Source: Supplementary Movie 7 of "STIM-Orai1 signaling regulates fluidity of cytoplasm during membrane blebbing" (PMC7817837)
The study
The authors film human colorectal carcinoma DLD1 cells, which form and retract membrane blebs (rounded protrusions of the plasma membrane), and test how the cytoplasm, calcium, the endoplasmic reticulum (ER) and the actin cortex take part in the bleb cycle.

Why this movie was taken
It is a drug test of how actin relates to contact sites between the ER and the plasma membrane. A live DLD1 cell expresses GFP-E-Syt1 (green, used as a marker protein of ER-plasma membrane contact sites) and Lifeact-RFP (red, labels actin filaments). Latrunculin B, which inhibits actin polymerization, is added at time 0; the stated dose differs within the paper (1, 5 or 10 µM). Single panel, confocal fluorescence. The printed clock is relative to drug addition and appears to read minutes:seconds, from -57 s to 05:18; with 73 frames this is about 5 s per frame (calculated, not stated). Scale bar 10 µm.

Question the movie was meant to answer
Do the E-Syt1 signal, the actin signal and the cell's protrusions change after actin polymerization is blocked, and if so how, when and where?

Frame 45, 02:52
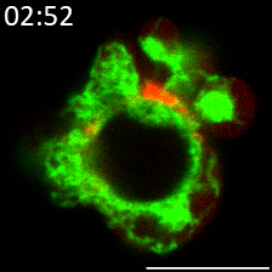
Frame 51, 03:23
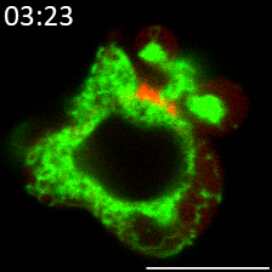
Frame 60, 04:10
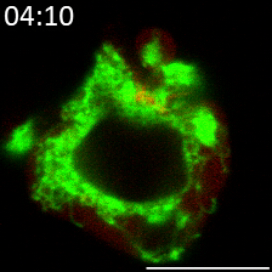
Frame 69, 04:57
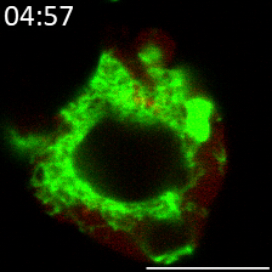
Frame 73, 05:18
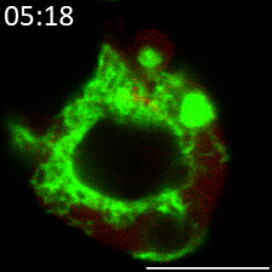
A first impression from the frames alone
A smooth E-Syt1 line several micrometres long grows along bare cell edge outside a rounded compartment. Seen: edge patches present around 03:49 to 04:10 join into a bright line by 04:52, which lengthens and smooths by 05:18. No Lifeact rim lies there. The line sits just where a rounded Lifeact-poor compartment meets the edge, while most adjoining edge faces ER-free cytoplasm. Established: E-Syt1 tethers ER to plasma-membrane lipids in a calcium-sensitive way. Inference: either contacts spread where cortex is missing, or the compartment squeezes ER against the membrane. The restriction to this one site favours a local cause over a cell-wide effect of actin loss.

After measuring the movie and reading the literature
Drug-treated cell: ER band lines bare edge
In one cell treated to block actin assembly, a band of internal membrane several micrometres long re-formed and brightened along one stretch of actin-free edge beside a rounded compartment; why it formed there is untested.

What cannot be tested comes first. There is one band, at one site, in one cell, and no second latrunculin movie. No membrane dye, neutral ER marker or tether mutant was filmed with the drug, so the cause is open.

What is seen: at the lower pole, E-Syt1-bearing ER lies within about half a micrometre of the cell edge. Its bright stretch lengthens from 1.5-2.7 µm in frames 58-67 to 6.9 µm in frame 72, then 5.0 µm. Its brightness nearly doubles between frames 67 and 71 and then falls, while sharpness and ER brightness elsewhere stay flat.

Several measurements cut the first reader's wording down. A dimmer edge run of 5-9 µm existed in frames 45-51, broke up, and re-formed; unevenness along the band does not clearly fall. A stricter test, requiring the edge to outshine the zone just inside it, leaves pole runs of at most 3.5 µm in frames 68-73 and finds short runs elsewhere. So this is the longest edge site, not the only one, and it re-forms and brightens rather than steadily growing and smoothing.

Missing cortex cannot explain the position. By frames 45-73 no part of the imaged perimeter keeps a Lifeact rim, yet 52-68% of it carries little E-Syt1 signal in frames 66-73. History may help: an ER-filled protrusion touched the edge here earlier, and the paper's arrowheads mark that protrusion. My best reading, at about even odds, is ER persisting at or returning to this old site.

The rounded compartment, about 3.6 µm wide, may shape the band, but the band overhangs it and brightens without its expanding. An ER sheet seen edge-on, or a local tilt, remains a serious rival, given the abrupt start and later dimming. Stronger signal on the membrane side than on the lateral rim fits tethering but does not prove it. The paper's own Supplementary Fig. 4a shows a neutral ER marker tracing long curves along an untreated bleb, so neither drug nor E-Syt1 enrichment is required for such a line.

In two untreated ER-marker movies, I saw contacts but no long late band. The source paper already states that latrunculin increases contact area and that contacts persist on actin-free protrusions; its stills stop at 161 s. What is left as new is one late band beside a compartment, a detail of a reported effect. The hint worth keeping is narrow: in this cell, losing the cortex was not enough to bring ER to most of the edge.

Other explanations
1. ER sheet seen edge-on or local tilt/out-of-plane movement (~25%). For: abrupt onset at frame 68, dimming by 73; continuous with the thin rim round the compartment in frames 64-66; neutral-marker ER looks alike in Supplementary Fig. 4a. Against: sharpness and sheet brightness flat, which excludes only a whole-field change.
2. Squeezing by the compartment (~20% as main cause). For: compartment lies directly inside the band; stable size. Against: brightening in frames 68-71 without expansion (9.9, 9.7, 9.3, 10.3 µm2); overhang on both sides; edge runs of 5.3-9.5 µm in frames 45-51 with a smaller dark region (3.7-7.2 µm2). Position correlation r = 0.19, n = 17 frames, uninformative as both barely move.
3. Vacuole or macropinosome with ER contacts on its own membrane (included in the uncertainty): compartment identity unknown.
4. Gain, saturation or splicing (<5%): sampled peak 217, totals smooth and no duplicates among sampled frames.

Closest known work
Nearest: PMC7817837 (source; opened). Same cell and effect: more/persisting ER-membrane contact on actin-free protrusions. Left as new: only the late re-forming band beside a rounded compartment, in one cell.
PMC6408583 (opened passages): calcium entry gives E-Syt1-linked ring contacts of 230-280 nm in HEK293. Same protein; far smaller, no actin drug. It cites Hsieh 2017 on cortical actin and ER-PM junctions, which I could not find or read.
PMC11927589 (opened one passage): more ER-PM contacts on actin-poor adhesive membrane of Stim1/2-deficient neutrophils; different cell and cause.
PMC11839039 (opened passages): BLTP2-marked ER contacts on macropinosomes fusing with the membrane; different protein, only a lead.
PMC13083957 (word search only, no match).

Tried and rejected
Steady growth and smoothing: not supported. Strict uniqueness: short runs elsewhere. Local loss of Lifeact as the cause: loss is cell-wide in the late frames. Whole-field focus change: rejected. Pure squeezing: disfavoured. Line-compartment position correlation: uninformative. First compartment tracker: failed, discarded. Literature searches found no such band, weak evidence of absence.

